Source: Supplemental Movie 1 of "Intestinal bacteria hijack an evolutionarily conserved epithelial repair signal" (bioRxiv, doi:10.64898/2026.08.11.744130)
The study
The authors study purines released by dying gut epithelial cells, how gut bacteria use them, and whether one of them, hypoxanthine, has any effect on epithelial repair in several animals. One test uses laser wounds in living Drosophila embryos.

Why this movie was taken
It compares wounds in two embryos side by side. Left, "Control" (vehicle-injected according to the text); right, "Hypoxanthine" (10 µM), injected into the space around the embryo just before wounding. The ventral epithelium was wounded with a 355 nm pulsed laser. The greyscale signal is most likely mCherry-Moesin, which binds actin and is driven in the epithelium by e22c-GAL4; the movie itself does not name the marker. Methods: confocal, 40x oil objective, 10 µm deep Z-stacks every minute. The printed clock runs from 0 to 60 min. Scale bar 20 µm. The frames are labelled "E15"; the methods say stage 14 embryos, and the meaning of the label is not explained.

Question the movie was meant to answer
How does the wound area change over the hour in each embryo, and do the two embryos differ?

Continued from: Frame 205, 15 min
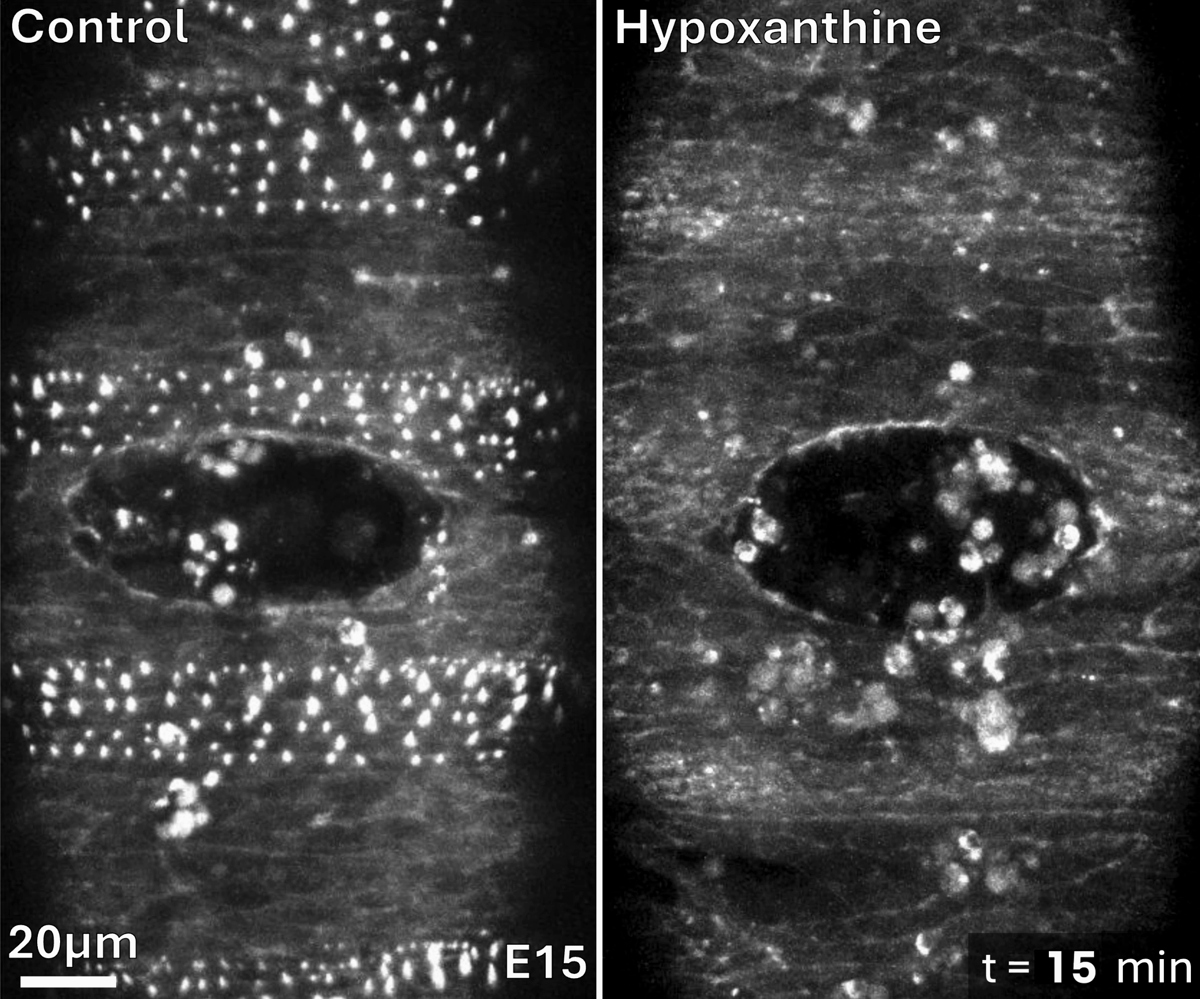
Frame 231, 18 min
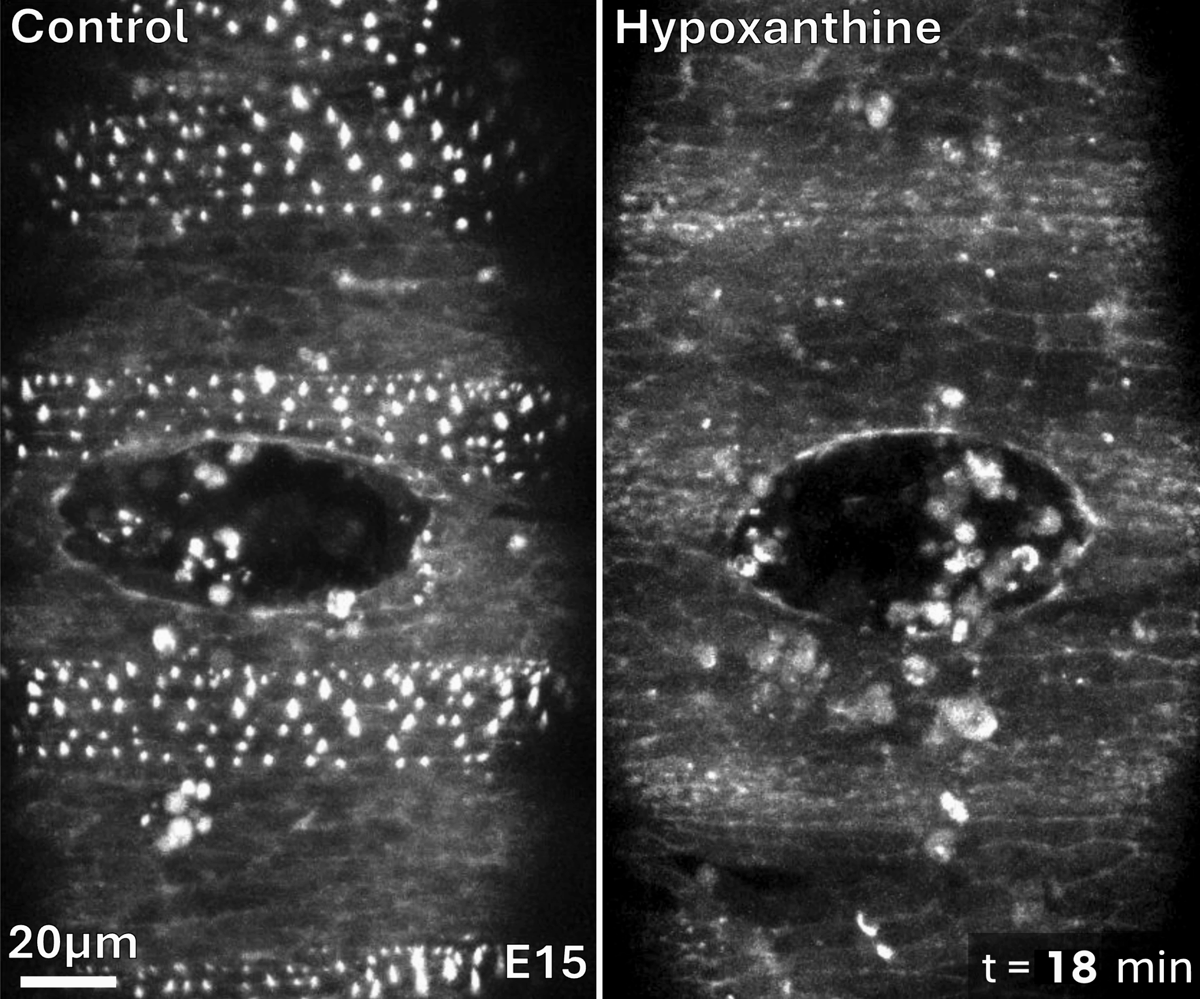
The hypoxanthine embryo's epidermis may be starting to draw in, while the control sheet holds its opening. The hypoxanthine wound now spans about 75 by 40 µm, down from a peak near 82 by 45 µm, and its rim has tightened into a smoother lens with pointed ends where the actin lines converge. That fits cable tension pulling the corners together, though no edges have visibly fused. The control wound remains about 77 by 36 µm despite an actin line along much of its edge. The latest change is only 2-3 µm, and the hypoxanthine wound is still slightly larger, so this is weak evidence for a difference.

Probable hemocytes keep converging. In the control, one crosses forward out of the rear denticle belt, about 20 µm in three minutes, and another reaches the rear margin. Behind the hypoxanthine wound, a distant cell advances about 10 µm, while a large one slides sideways and lengthens, suggesting it is exploring or blocked rather than steadily homing.

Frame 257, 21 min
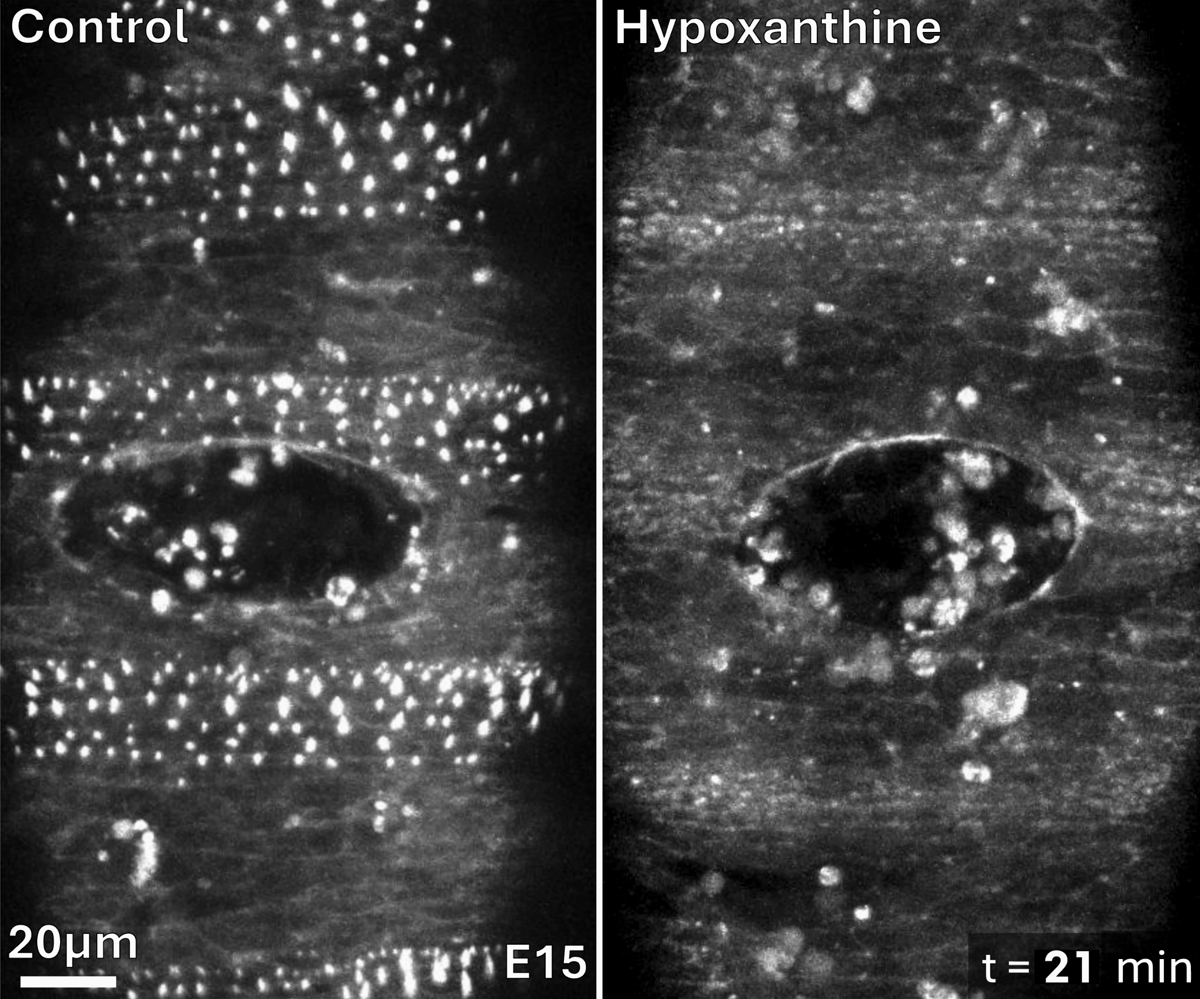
Both epidermal sheets now seem to be drawing inward, so the hypoxanthine embryo's apparent head start is less distinct. The control wound shrinks from about 77 by 36 to 75 by 33 µm, its first narrowing beyond 1-2 µm. The hypoxanthine wound shortens from about 75 to 72 µm while staying near 40 µm wide. Its rim thickens at one corner, where front and rear actin lines meet, consistent with cable tension pulling that end inward. No fusion is visible, and hemocytes blur the rear margin, so the areas remain approximate.

Recruitment continues independently of these small edge movements. A loose group behind the hypoxanthine wound advances roughly 12 µm to its rim, with some cells apparently entering, while the large cell behind it still slides mostly sideways. In the control, one cell moves about 8 µm to the rear edge. The distant cluster stretches into a curved chain and drifts away, so it is not homing as a group.

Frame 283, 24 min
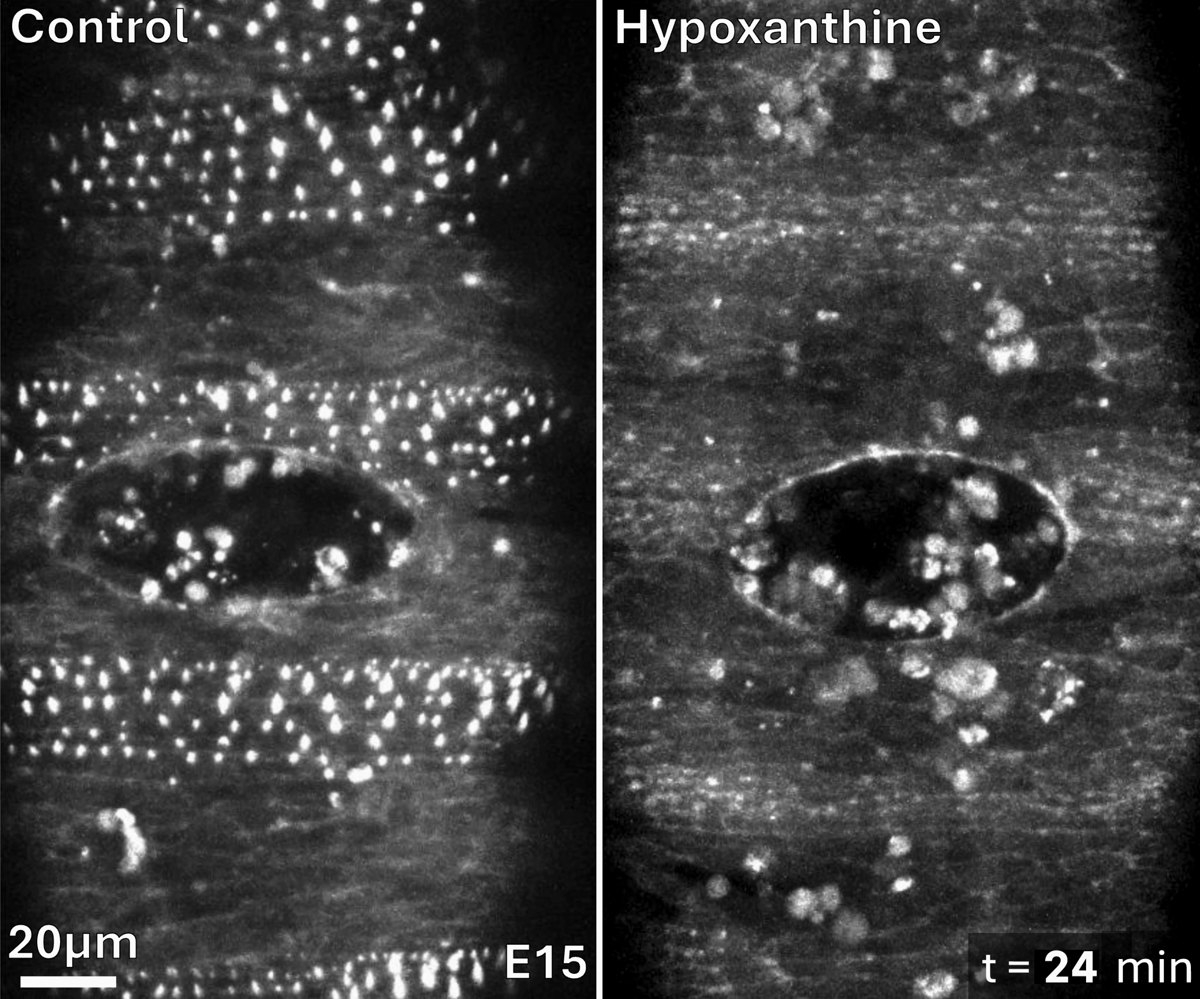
The hypoxanthine embryo's epidermis continues to draw in slowly, while the control sheet barely advances. The hypoxanthine wound shrinks from about 72 by 41 to 70 by 39 µm, and its actin rim now also traces much of the rear margin that hemocytes had blurred, leaving a smoother oval. A more complete cable would pull evenly around the hole, but cell outlines and deeper clusters also became clearer, so a focus shift may have exposed existing actin. The control stays near 75 by 32 µm, its rim no brighter. A 2 µm change in one embryo is not a hypoxanthine effect.

The large hemocyte behind the hypoxanthine wound, which had mostly slid sideways, turns and comes about 7 µm closer to the rim. A cluster ahead travels about 14 µm, but mostly sideways and only some 6 µm toward the wound, so it is not clearly homing. Vesicle-filled cells inside spread into a row along the rear edge, perhaps crawling along it or engulfing debris. In the control, one cell leaves the rear rim for the interior and a pair moves into the rear denticle belt.

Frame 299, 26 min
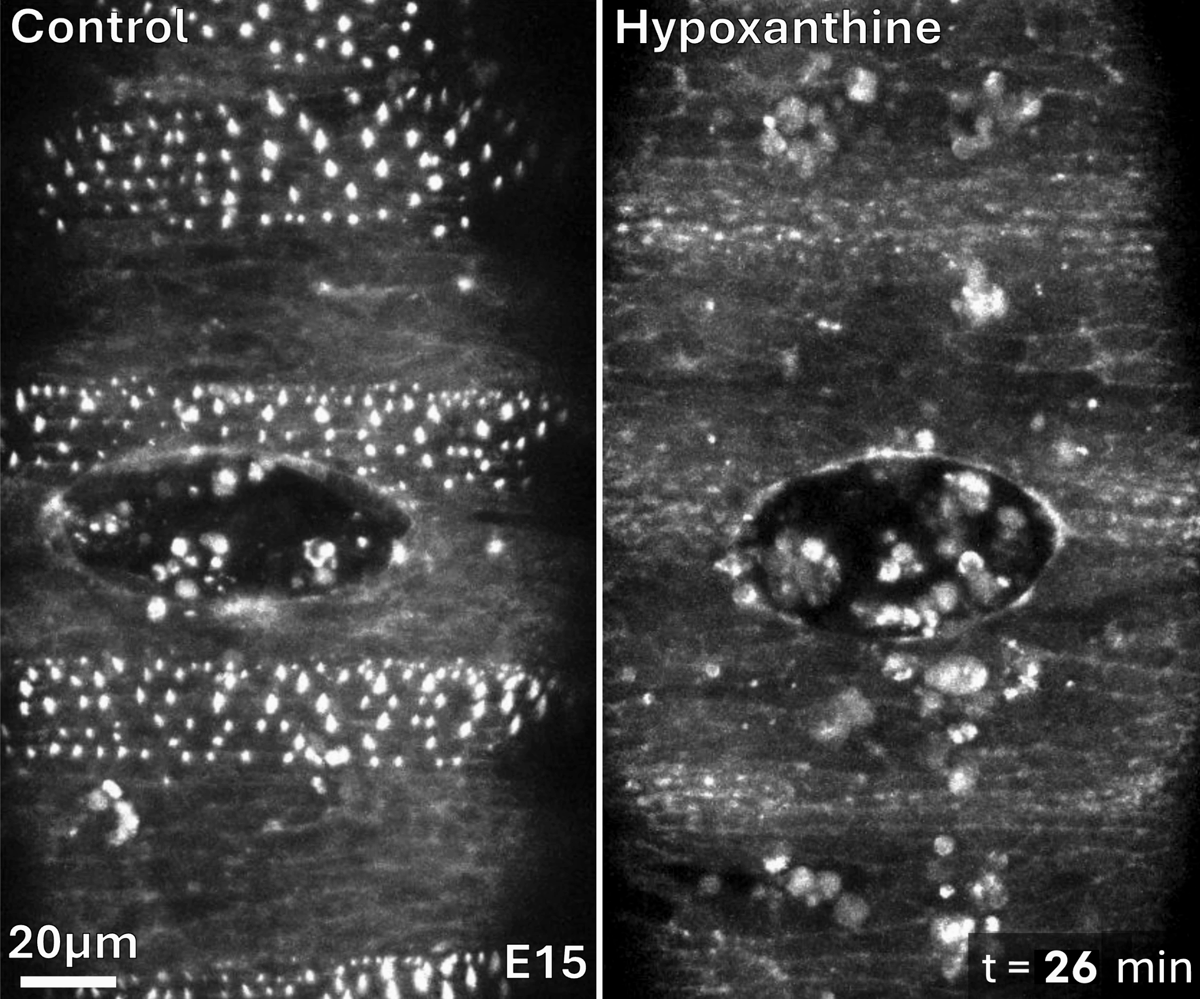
The epidermis in both embryos draws in a little more, and this time the control moves at least as much. Its wound goes from about 75 by 33 to 74 by 31 µm, nearly all in the last minute. Its front edge straightens and actin brightens where front and rear rims meet at one end, as expected if the cable gathers at the corners. Some control denticle precursors also shift, so a body twitch or focus change may add to the narrowing. The hypoxanthine wound reaches about 68 by 38 µm, with an unbroken-looking rim but no visible zipping.

Hemocyte traffic remains mixed. In the hypoxanthine embryo, a cell slides about 9 µm to the front rim, a speckled cell behind comes about 10 µm closer, and a group farther back advances. The front cluster that had approached reverses by about 10 µm, so it is exploring rather than steadily homing. Inside, a vesicle-packed body about 15 µm across becomes clear, probably a debris-laden macrophage spreading or rising into focus.

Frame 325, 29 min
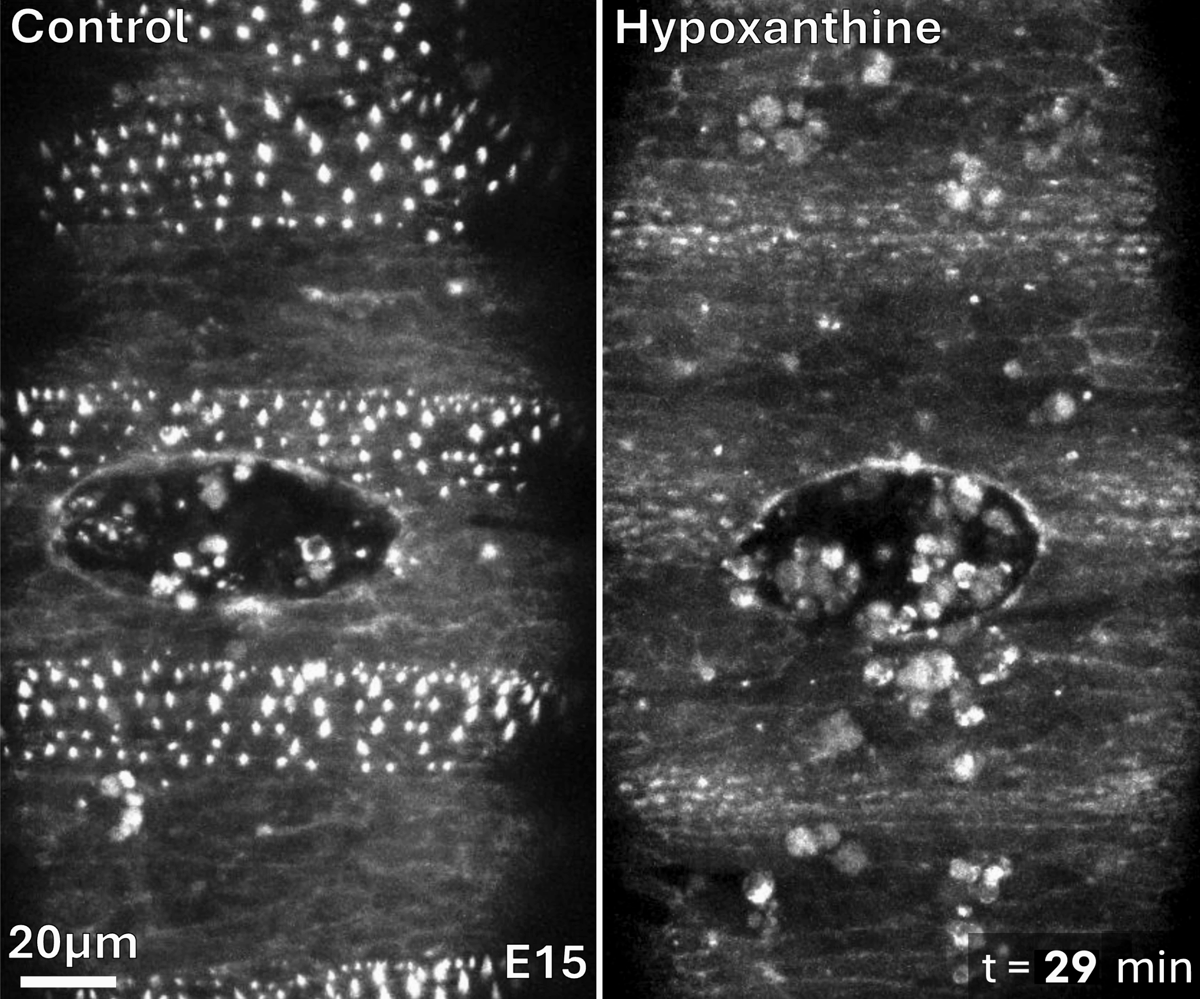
The hypoxanthine embryo's epidermis is now drawing in fastest at one corner. Its wound shortens from about 68 to 64 µm and narrows to roughly 36 µm. The corner with the brighter actin rim moves inward about 4 µm in small steps while the opposite end stays put. Uneven cable tension, or early zipping there, could do this, but no fused seam is visible. Hemocytes again blur the rear margin, so its width is uncertain. The control only drops to about 72 by 30-31 µm. The hypoxanthine wound is now shorter but still taller, and two embryos cannot show the cause.

Hemocytes continue to move both ways. The front cluster in the hypoxanthine embryo retreats another 22 µm or so, while groups far behind advance about 10 µm, except one cell that splits off and heads away. Cells inside gather toward the rear edge. In the control, a pair crosses the rear denticle belt, about 17 µm toward the wound, so recruitment is still active.

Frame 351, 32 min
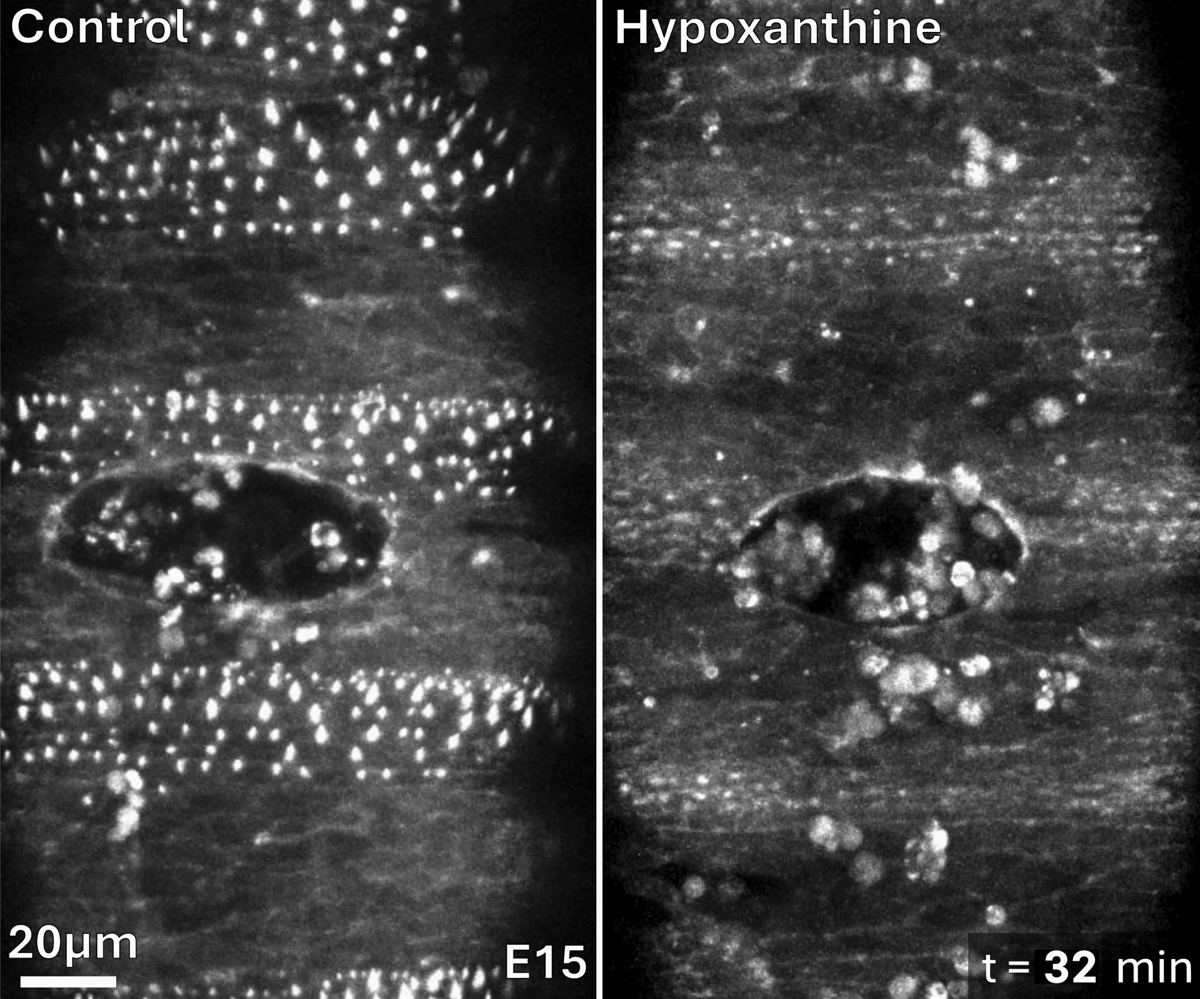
The hypoxanthine embryo's epidermis takes its largest inward step so far, while the control sheet stays at about 72 by 30 µm. The hypoxanthine wound narrows from roughly 36 to 32 µm, mostly after 31 min, and shortens to about 62 µm. Its front and rear margins both approach, and a vesicle-filled cell that sat just inside the front rim now straddles it, having barely moved itself. That suggests the actin-lined edge is sliding over hemocytes beneath it. Cable contraction fits this, but deep rosettes ahead of the wound vanish around 30 min, so a depth change may add to the narrowing. No fused seam is visible. The embryos' widths are now similar and the hypoxanthine wound is shorter, but this remains one pair.

Hemocytes still go both ways. Behind the hypoxanthine wound, two cells advance about 11 µm, while a speckled one moves some 13 µm sideways. In the control, a bright pair leaves the rear denticle belt and comes about 8 µm closer.

